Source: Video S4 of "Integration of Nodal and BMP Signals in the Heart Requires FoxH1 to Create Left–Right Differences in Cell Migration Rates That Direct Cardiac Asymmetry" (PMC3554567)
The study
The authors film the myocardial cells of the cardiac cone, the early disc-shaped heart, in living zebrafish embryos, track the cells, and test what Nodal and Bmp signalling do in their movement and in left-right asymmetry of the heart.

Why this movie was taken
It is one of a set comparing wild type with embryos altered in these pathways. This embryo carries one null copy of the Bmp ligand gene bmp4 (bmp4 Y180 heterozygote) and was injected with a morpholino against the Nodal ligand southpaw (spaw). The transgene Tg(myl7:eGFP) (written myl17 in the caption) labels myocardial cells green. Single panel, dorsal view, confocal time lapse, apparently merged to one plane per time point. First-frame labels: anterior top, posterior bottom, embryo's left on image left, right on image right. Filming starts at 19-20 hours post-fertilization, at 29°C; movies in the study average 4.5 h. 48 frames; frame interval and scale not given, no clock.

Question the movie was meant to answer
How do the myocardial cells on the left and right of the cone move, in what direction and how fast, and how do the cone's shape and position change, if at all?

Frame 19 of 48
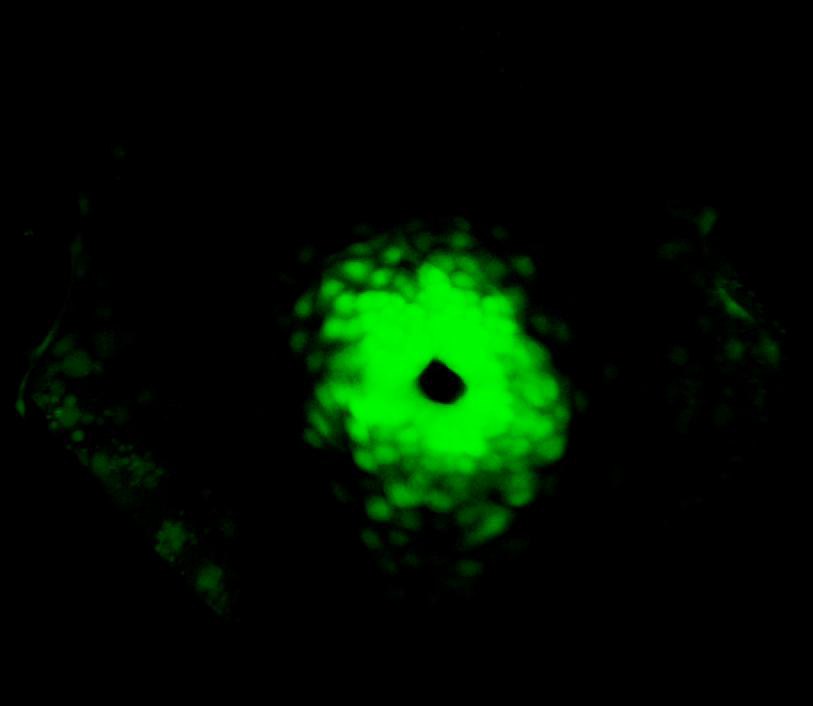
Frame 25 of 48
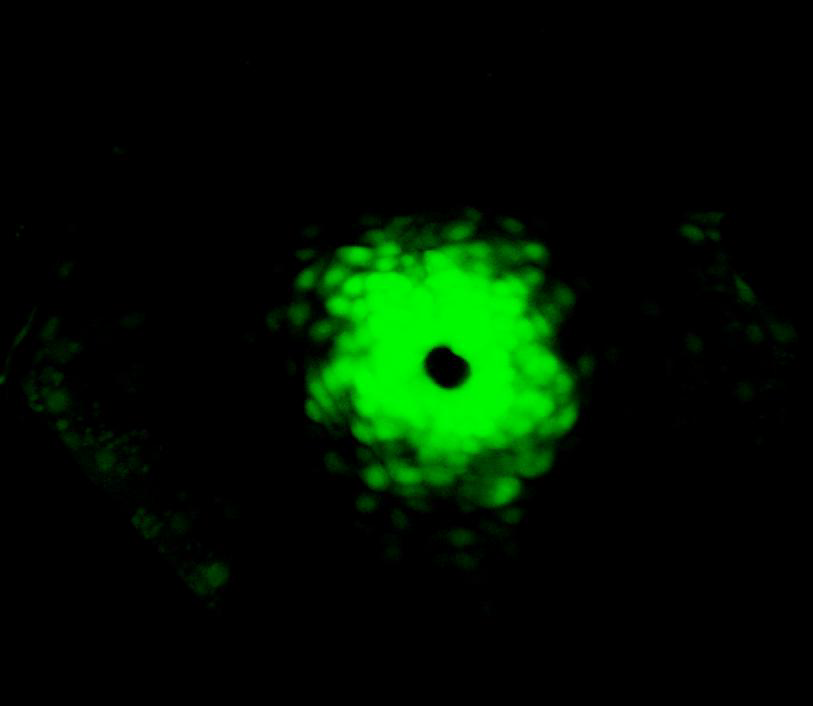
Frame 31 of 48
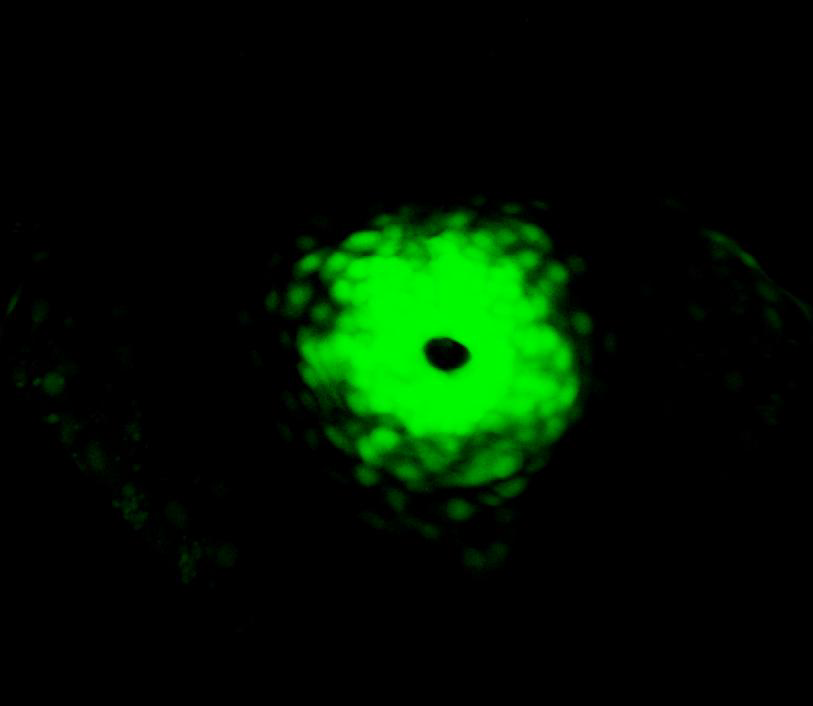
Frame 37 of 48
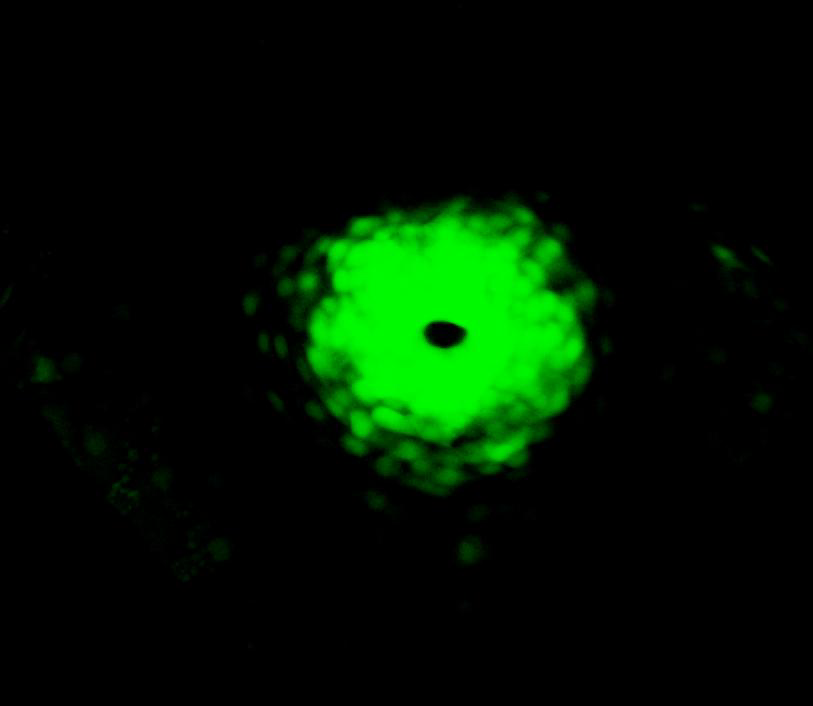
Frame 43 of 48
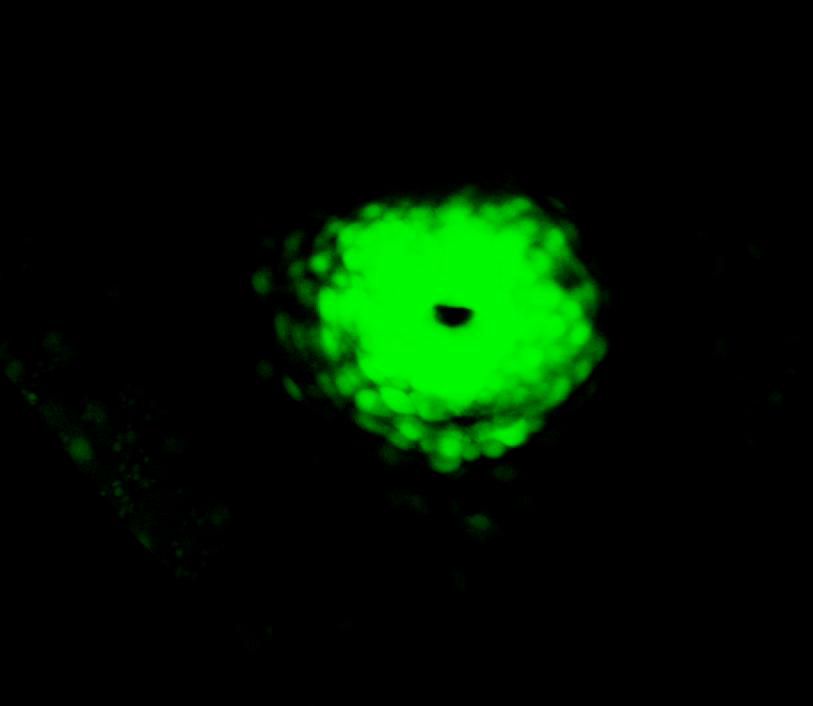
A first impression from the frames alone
The posterior cleft has a dim precursor and may be a late-joining arc rather than a new fold. Frames: my notes dated the cleft from frame 37, but a dim band already separates the core from a posterior arc of cells in about frames 15-27. It is clearest right of the midline. It fills with weak, blurred myl7:eGFP signal in frames 29-35, then reopens as a sharp dark crescent that extends rightward in frames 37-48. Inference: the ring may never have sealed to the posterior cells that caught up with it. Those cells could lie as a second tier over or under the core, and the cleft would then be a persistent boundary, perhaps ventricular versus atrial or venous. This weakens the claim that folding starts at frame 37. A real fold along a pre-existing boundary would reconcile the two.

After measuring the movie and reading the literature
A rear cleft widens in the early heart
In one zebrafish embryo with reduced Nodal and Bmp4 signals, a dim gap at the back of the early heart partly fills and then, from about frame 32, a darker cleft opens nearby and widens, but the flattened movie cannot show whether this is a fold or an older boundary.

The missing tests come first: the movie is one flattened view of one embryo, so no reslice, chamber marker or replicate could be examined. Whether the rear cleft is a fold or an older boundary therefore stays open.

The early dim band is real. In frames 12-18 a grey patch lies behind and to the right of the core. At frame 18 every profile 15-30 degrees right of posterior dips there. It is ordinary in size: 0.15 of body width, against up to 0.12 in wild type and 0.20 in a spaw morphant, where posterior cells are also loosely packed.

The band fills unevenly. Two of three tracked points rise from about 30 to over 80 by frame 20, dip at frame 26 and rise again at 28; the third peaks near frame 34. Near the midline no inner valley is found at frames 30 and 33. Further right a shallower dip persists at every sampled frame from 12 to 48, which speaks against complete closure.

From about frames 32-34 a slit appears near the midline, darkens to 8-22 by frame 42 and extends right. Its length equals the spaw morphant's largest gap at frames 38-42 and exceeds every other movie only at frame 46 (0.34). The long crescent is absent in 0 of 5 detections elsewhere, but the detector missed a faint band at the ntl tube base.

Late joining is supported by few cells. Of five arc blobs linked back from frame 44, one came from a faint outer row, one gave no approach, and three were lost. The bright arc cell seems to come from behind by flow and eye. None of five forward links passed frame 31. Optical flow went against my first reading: it keeps early-arc cells behind the cleft and maps cleft material to the early patch, as a persistent boundary predicts.

I narrowly favour a late fold or depth step beside an already loose zone (45%) over a persistent boundary between tiers (35%). The paper says posterior center cells in these genotypes ultimately involute. Involution in wild type is right-sided, and spaw morphants form a midline tube without rotation. What remains new is only the visible course of a posterior cleft in this one embryo. Reslices of the original stack at frames 17, 31, 34 and 46 would decide it.

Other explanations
A. Persistent boundary between the core and a late-joining tier (first reader), 35%. For: continuous relative dip at 15-30 degrees right; flow position and order of cells; 1 of 5 backward links from an outer row. Against: no inner valley at 0-15 degrees in frames 30 and 33; fluorescence fills the band (though cells above or below could do this). Ventricular versus atrial or venous identity is untested.
B. Late gap from loose packing or rearrangement, no fold and no lasting boundary, 15%. For: gaps come and go in WT and spaw morphants, up to 0.20 of width. Against: continuous 0.34 crescent at frame 46.
C. Display, tilt or focus change, 5%. For: growing saturation, merged plane. Against: arc cells stay sharp and brighten while the cleft darkens.

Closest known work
Nearest opened: PMC3554567 (source): posterior center cells in this genotype go straight anterior and ultimately involute. Left as new: only the course and timing of a visible posterior cleft in one embryo.
PMC9492702 (passages read): right primordium involutes ventrally in wild type; in spaw morphants the tube forms at the midline without rotation. No posterior cleft in passages read; bmp4 not examined there.
PMC8230053 (review, passages read): cone tilt with a right-sided involute (citing Rohr 2008, not opened); disc edges form the inflow tract; second heart field cells add to both poles.
PMC10560569 (passages read): cone fuses posteriorly first in wild type, which bears weakly against a never-sealed ring.
PMC5962599, PMC5995544 (abstracts only): later progenitor and venous pole cell addition.

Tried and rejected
Withdrawn: that early-arc cells end on the core side of the cleft. No link reaches frame 32; flow puts the leftmost early-arc cell at y 109 at frame 45, behind the slit's level (about y 103), and 'arc2' behind it too. The 'arc2' blob link drifts backward to y 142 at frame 24, then y 130 at frame 30, and may have jumped cells; at face value it also stays on the arc side. Flow itself can slip (errors 2-9 px; smooth prior). Lumen segmentation failed at frames 1 and 48, so the frame-48 polar panel is invalid and a smooth centre fit replaced it. The detector missed the visible ntl band, so its zeros are weak. Frame 37 as onset was replaced by about 32-34.

